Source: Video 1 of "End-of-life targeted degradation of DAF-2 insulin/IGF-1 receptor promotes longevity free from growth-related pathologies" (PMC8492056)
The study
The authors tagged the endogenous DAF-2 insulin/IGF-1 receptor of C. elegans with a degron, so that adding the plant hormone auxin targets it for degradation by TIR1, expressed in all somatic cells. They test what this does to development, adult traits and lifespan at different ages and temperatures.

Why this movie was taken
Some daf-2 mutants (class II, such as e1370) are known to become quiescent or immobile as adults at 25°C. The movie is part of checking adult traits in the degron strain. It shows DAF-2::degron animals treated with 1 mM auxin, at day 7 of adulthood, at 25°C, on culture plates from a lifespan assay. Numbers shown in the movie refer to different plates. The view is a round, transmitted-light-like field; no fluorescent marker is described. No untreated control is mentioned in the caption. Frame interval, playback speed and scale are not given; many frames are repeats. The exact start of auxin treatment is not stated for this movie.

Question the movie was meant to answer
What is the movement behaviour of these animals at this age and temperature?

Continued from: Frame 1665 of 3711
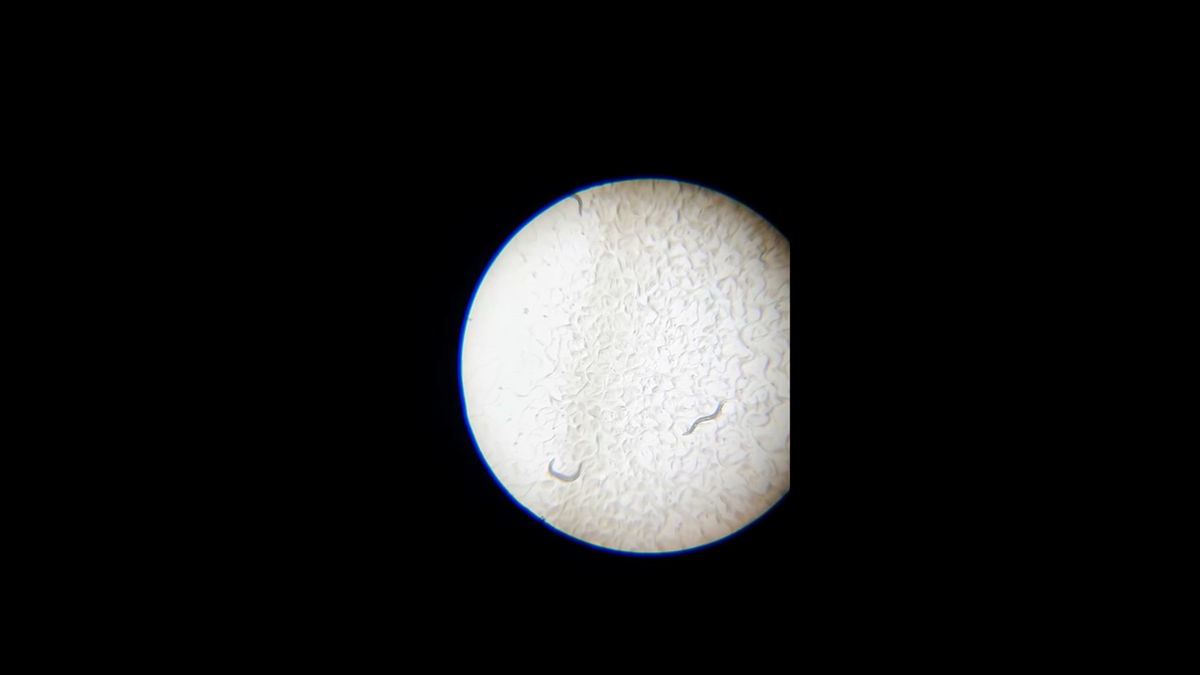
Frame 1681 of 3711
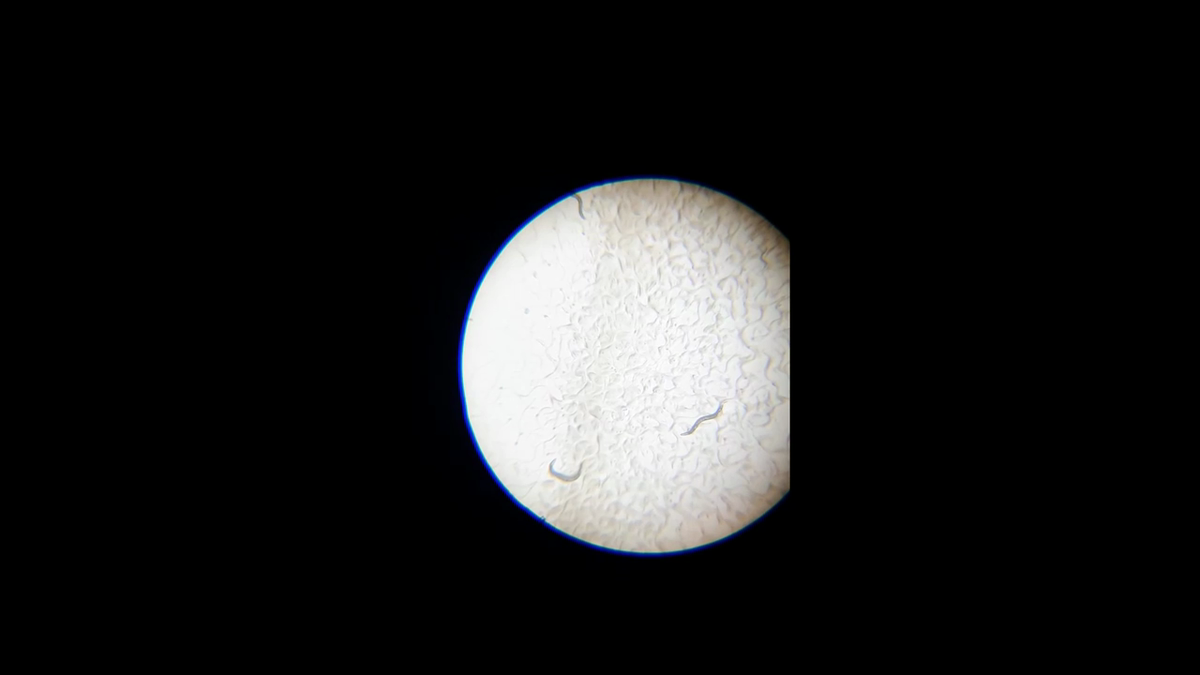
The worm deeper in the lawn continues its run at about its earlier pace, sliding by only a few hundredths of a body length. Its leading tip stops dipping and levels out, which may be the first sign of a counter-bend as head and neck motor neurons shift contraction to the opposite muscles. The worm entering at the upper edge also extends a little further into the field, its body still following a smooth curve.

The worm at the lawn border holds its U-shape with no clear displacement, so whether this bend becomes a turn or a simple head swing is still undecided. At its recent rate, it would have moved only a few hundredths of a body length in this time, so slow crawling cannot be told from a brief pause. Because it was bending and sliding just before, its stillness is not evidence of quiescence.

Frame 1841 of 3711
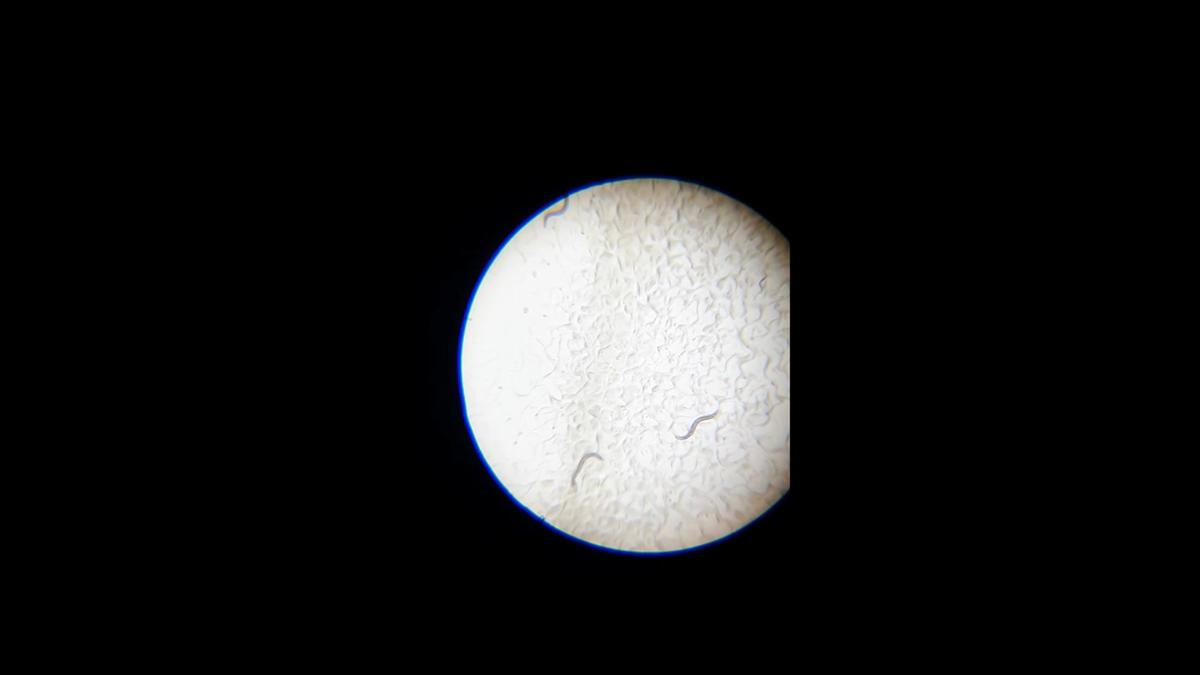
The worm at the lawn border reverses, which settles the open question about its U: the bend was neither completed as a forward turn nor ended by a simple head swing. The end that had been leading is drawn back through the curve while the former trailing end slides into the lawn for roughly three-quarters of a body length. The body then lingers in an arch, and the original leading end pushes out again, now along the border. Its new heading is opposite to where the tip pointed in the U, but only roughly at right angles to the run it had been making out of the food. The worm has thus reoriented by backing and swinging its head, without an omega turn. Command circuits probably switched from AVB-driven forward to AVA-driven backward output and back; the lawn edge may have triggered this, but that is a guess.

The worm deeper in the lawn seems to back slightly, then advances a little with its leading tip counter-bending. At the upper edge, the end that had slid in withdraws again as a second body segment emerges beside it, in an S-curve toward the sparser agar. One folded worm that has switched direction cannot be told from two. Switching direction at all argues against quiescence here.

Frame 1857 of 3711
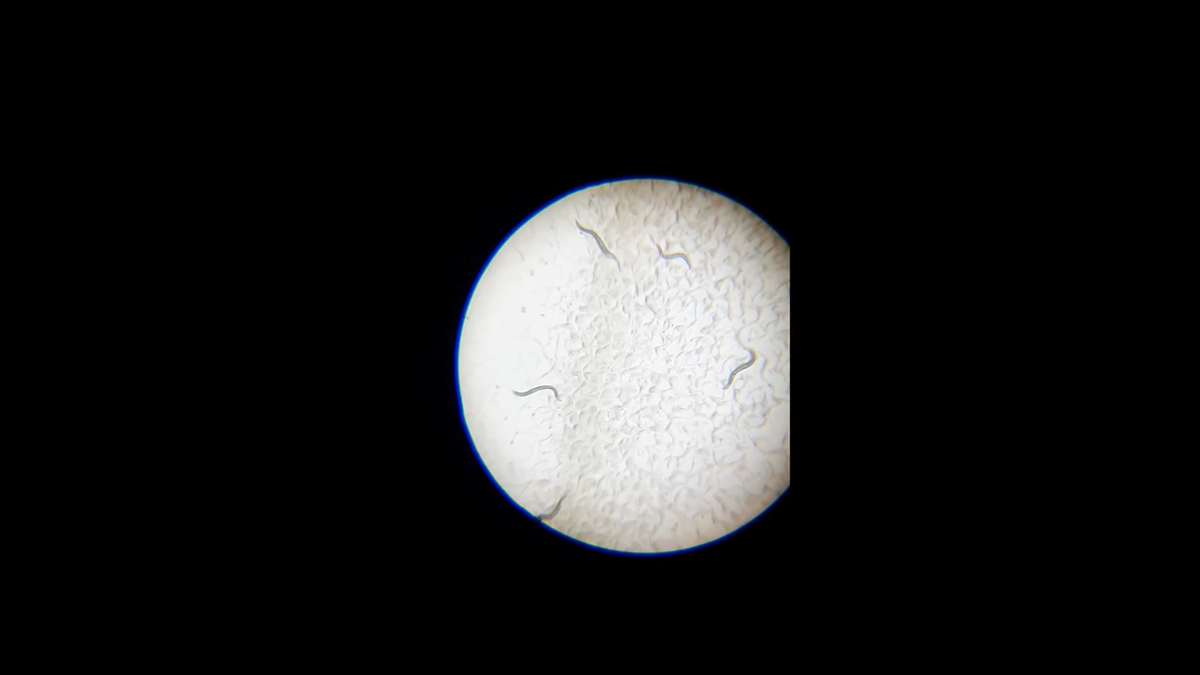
The abrupt rearrangement of worms here is an edit, not behaviour: no crawling animal could reach these positions between one sampled moment and the next. The agar, its grooves and the lawn border are unchanged, and five worms again occupy the places described when this plate first appeared: one just outside the food with its near end at the lawn, two near the top, one deeper in the lawn, and one leaving at the bottom. The same recording has therefore most likely restarted, although a separate clip of this field cannot be fully excluded. These worms should not be counted as new animals, nor their return as evidence of recovery or renewed activity.

Just before the cut, the border worm and the worm deeper in the lawn barely changed posture. Since it, all five keep their crawling-type bends without clear displacement. Both stretches are too short to separate slow crawling from pausing, so the earlier evidence stands: worms on this plate can crawl, reverse and steer, with DAF-2 loss and normal vigour still unmeasured.

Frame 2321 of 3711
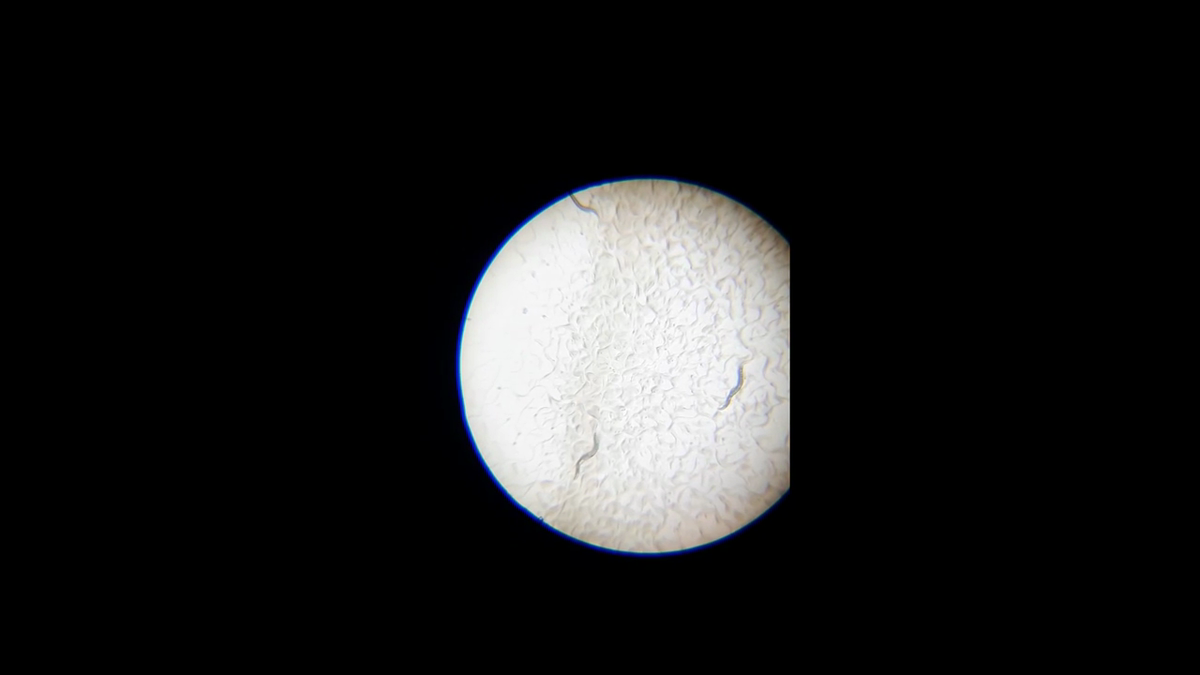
The worms repeat the earlier bout move for move, which confirms that the recording restarted: no independent animals would reproduce the same bends, reversal and exits in the same order. The sample on this plate therefore stays the same, and this stretch cannot count as a second bout of activity.

The replay does show how the border worm steers. It enters the food by a full undulation, its bend flipping sense and back; its leading tip then keeps bending to the same side, and the body follows until it runs along the border and hooks toward sparser agar. That gradual curve suggests a sustained dorsal–ventral bias in the head and neck motor neurons. The worm deeper in the lawn advances, backs almost to its starting posture, then advances again. The two worms near the top head out by nearly the same route, one after the other, perhaps guided by a shared groove or the lawn edge, although coincidence is possible.

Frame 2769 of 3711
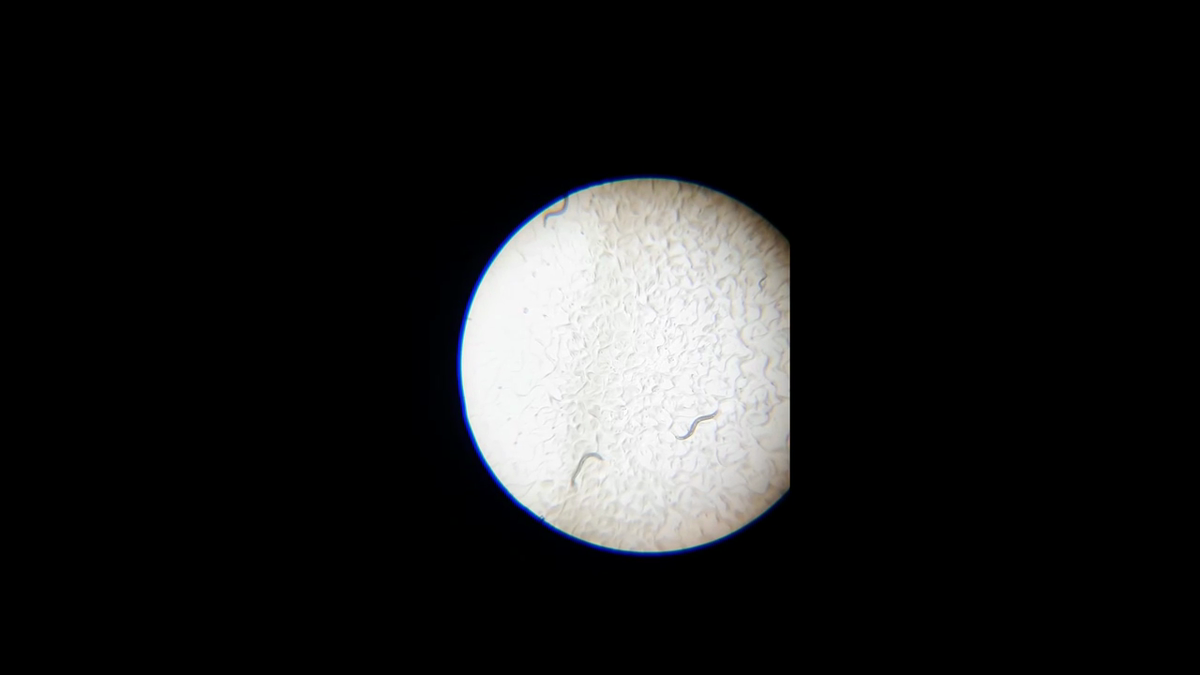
The border worm alternates advance, backing and stalling rather than crawling at a steady pace, and its long reversal comes straight after a stall. It reaches toward the sparser agar, backs by roughly a seventh of a body length, then advances again with its tip hooked the other way and draws its body into the U. It holds that U almost unchanged before backing quickly into the lawn, pausing, and pushing its original leading end out along the border. The worm deeper in the food slides forward while the U is held, so the stall belongs to the animal and is not repeated frames. A short backing, a stall and a longer backing fit competition between AVB-driven forward and AVA-driven backward circuits, perhaps with the dopamine-dependent slowing that worms show on food in other work (PMC13401234). It does not look like lapsing into quiescence.

The deeper worm advances about a body length in all, with one brief hesitation. At the upper edge, the worm sliding out leaves only its trailing tip in view; the tip slides back in, probably by backing, and withdraws again as an S-curved body emerges beside it. This is still the replayed bout, now close to where the first pass ended, so it refines the timing but adds no animals to the sample.

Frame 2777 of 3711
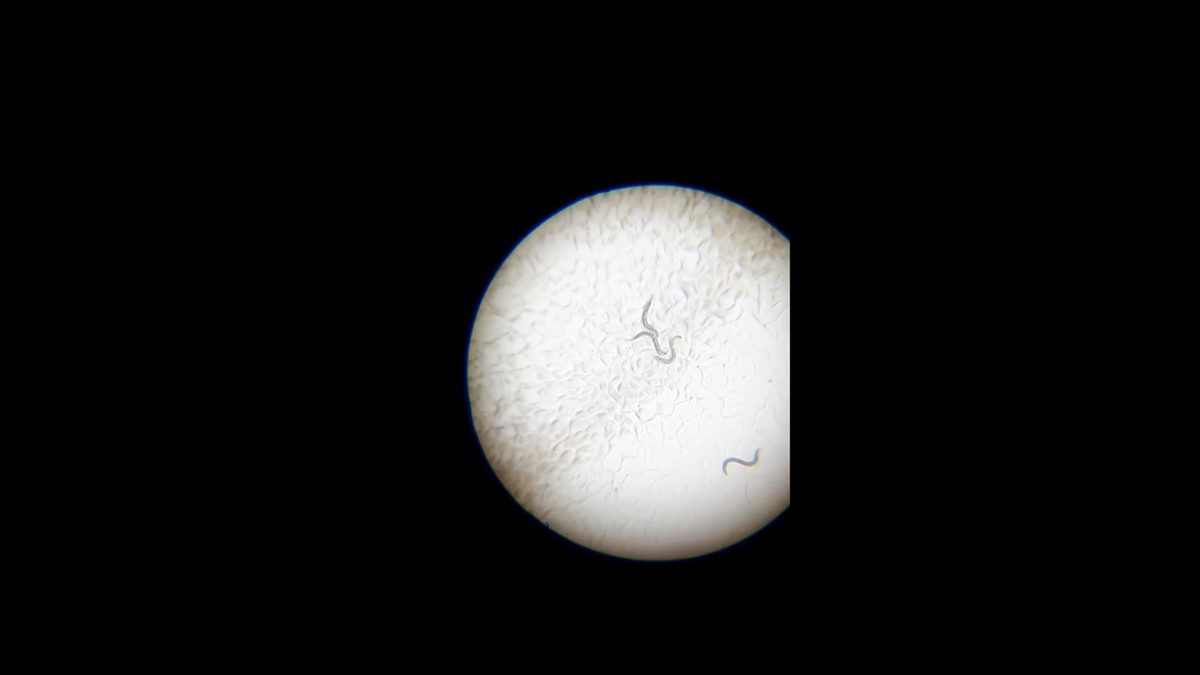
The movie moves to a third field, with a different lawn border and no worm in its earlier place, so this is probably another plate and a fresh sample; nothing about the change of scene is behaviour. A cluster of what look like three adults lies at the edge of the food, bodies touching or overlapping, although the contact makes two hard to exclude. Another rests in an S-shaped bend on the sparser agar beyond the lawn.

All hold curved postures that crawling muscle could set, but a single view of them cannot separate movement from quiescence. The grooves carved densely through the lawn and thinly outside it record earlier crawling by unidentified worms.

The clustering may be chance, or the thick bacterial border may hold them: in other work, oxygen sensing and the neuropeptide receptor NPR-1 govern bordering and aggregation, while the laboratory strain N2 mostly feeds alone. Whether these animals slide past one another is the next test.

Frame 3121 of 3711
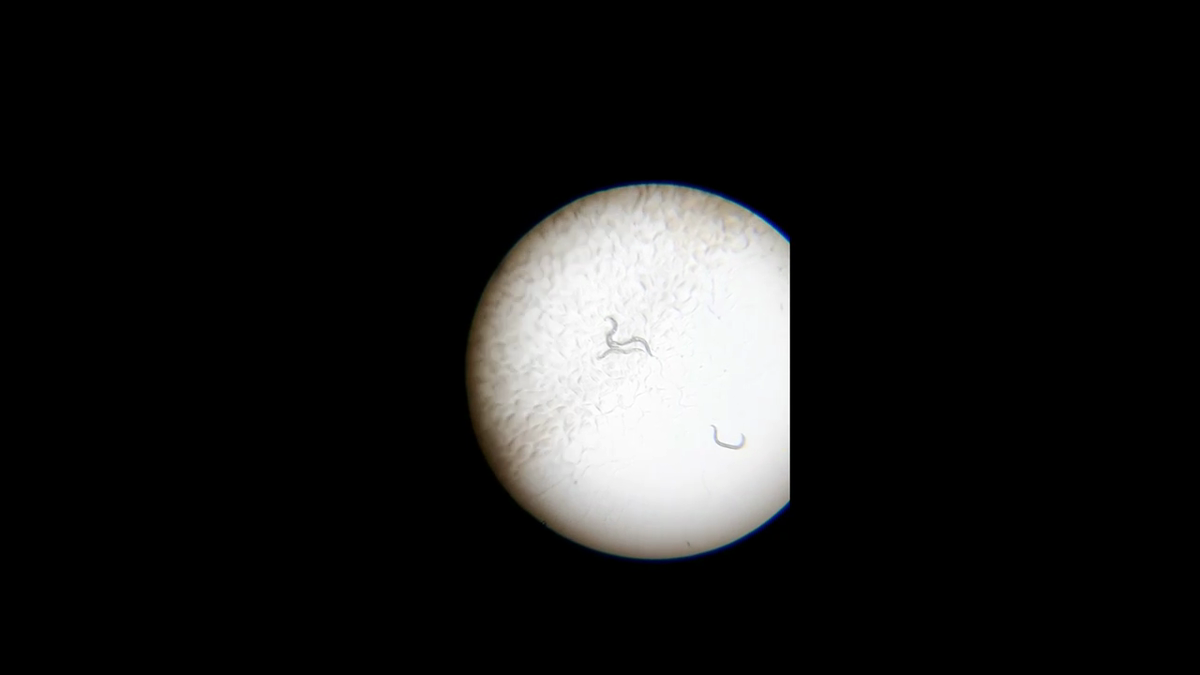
The worms in the cluster slide over and past one another, so this is contact between crawling animals and not a heap of quiescent ones. The "#3" label confirms a new plate. The worm reaching furthest into the lawn draws down toward the others by about half a body length. The middle worm slides along the inside of its neighbour's U-shaped bend and out the far side, moving most of a body length toward the sparser agar with its inner end still in the contact. That neighbour draws its own bend straight and edges the other way, into the lawn. The contact persists while the postures change, perhaps because the food border or touch holds them, though overlap still makes some body outlines uncertain.

The worm beyond the lawn flips its bend and crawls away from the food by most of a body length, then nearly stalls, its lawn-facing tip swinging and curling upward as it backs slightly. Its return to view comes mainly from a shift of the plate, because the grooves and lawn move with it. A run followed by a pause is an ordinary motor pattern and does not show receptor-loss quiescence.

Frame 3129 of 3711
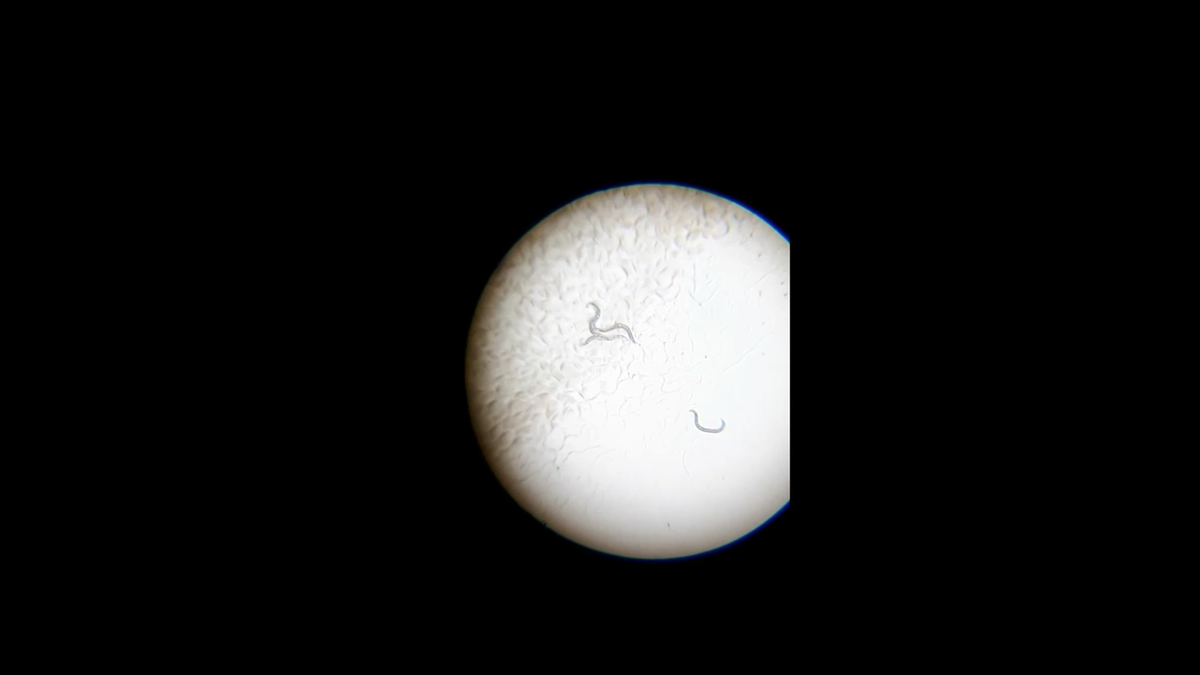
The lone worm is starting to move again, back toward the food. The whole plate shifts, carrying the cluster, the lone worm, the grooves and the lawn together, and that displacement is not locomotion. Relative to the marks on the agar, though, the lone worm itself slides toward the lawn by about a twentieth of a body length. Its lawn-facing tip bends over to the opposite side from the U behind it, while the other end keeps its upturned curve. A counter-bend at the end facing the food suggests that its motor circuit is resolving the near-stall by reversing the earlier outward travel, with body-wall muscle contracting on the other side at the new leading end. So small a step could still be a tip swing, and only continued sliding will confirm a run.

Once the plate's motion is discounted, the clustered worms keep nearly the same bends and points of contact, and the tip reaching into the lawn stays hooked. Any slide there is too small to separate from a pause. Because these animals were crawling just before, lasting quiescence is not shown.

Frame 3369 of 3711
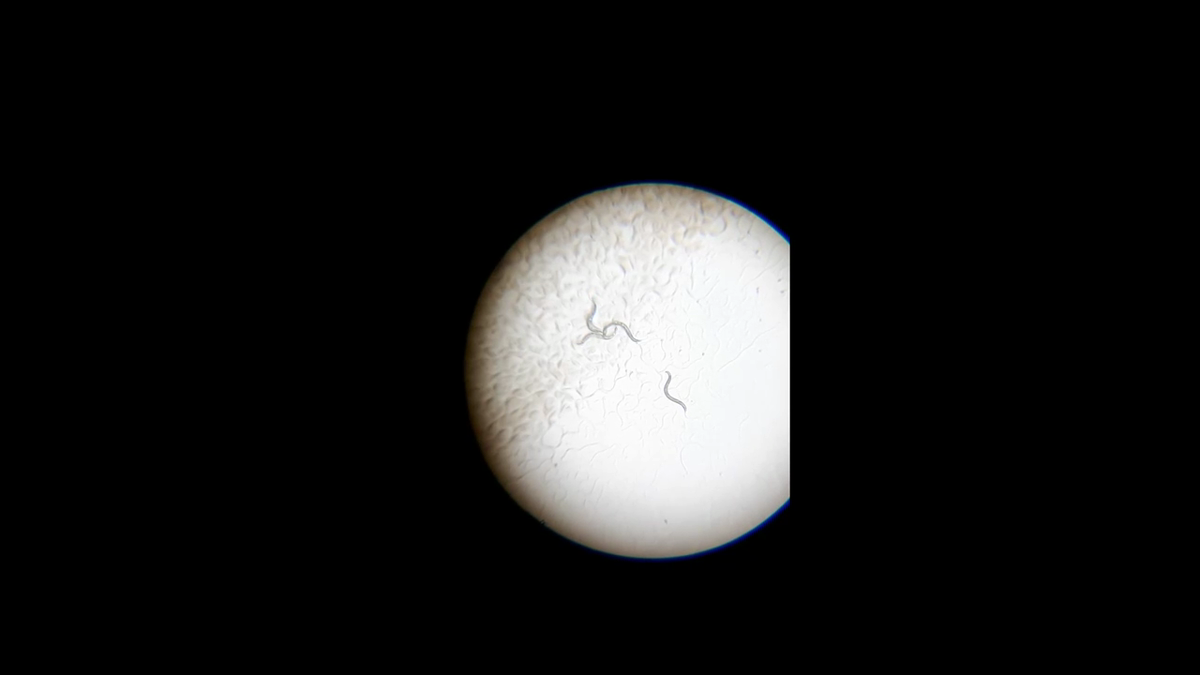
The lone worm's restart becomes a run of about nine-tenths of a body length back toward the food, so its motor circuit had been pausing, not shut down. The end facing the lawn leads, its tip swinging from side to side, while the upturned opposite end straightens and follows. Progress falls to about half its earlier pace as the leading tip hooks over and bends back, but does not stop. This undoes the earlier outward movement with the other end now leading. One of the two runs was therefore probably backing, driven by AVA and A-type motor neurons, but the unresolved head leaves open which. Returning to the food could reflect chemosensory or oxygen cues, or chance.

The clustered worms keep bending and sliding while staying in contact. The tip in the lawn unhooks and extends, then draws back a little; a neighbour's inner end pulls away and curls down at the junction. Small net displacement here reflects local movement at the food border, not immobility.

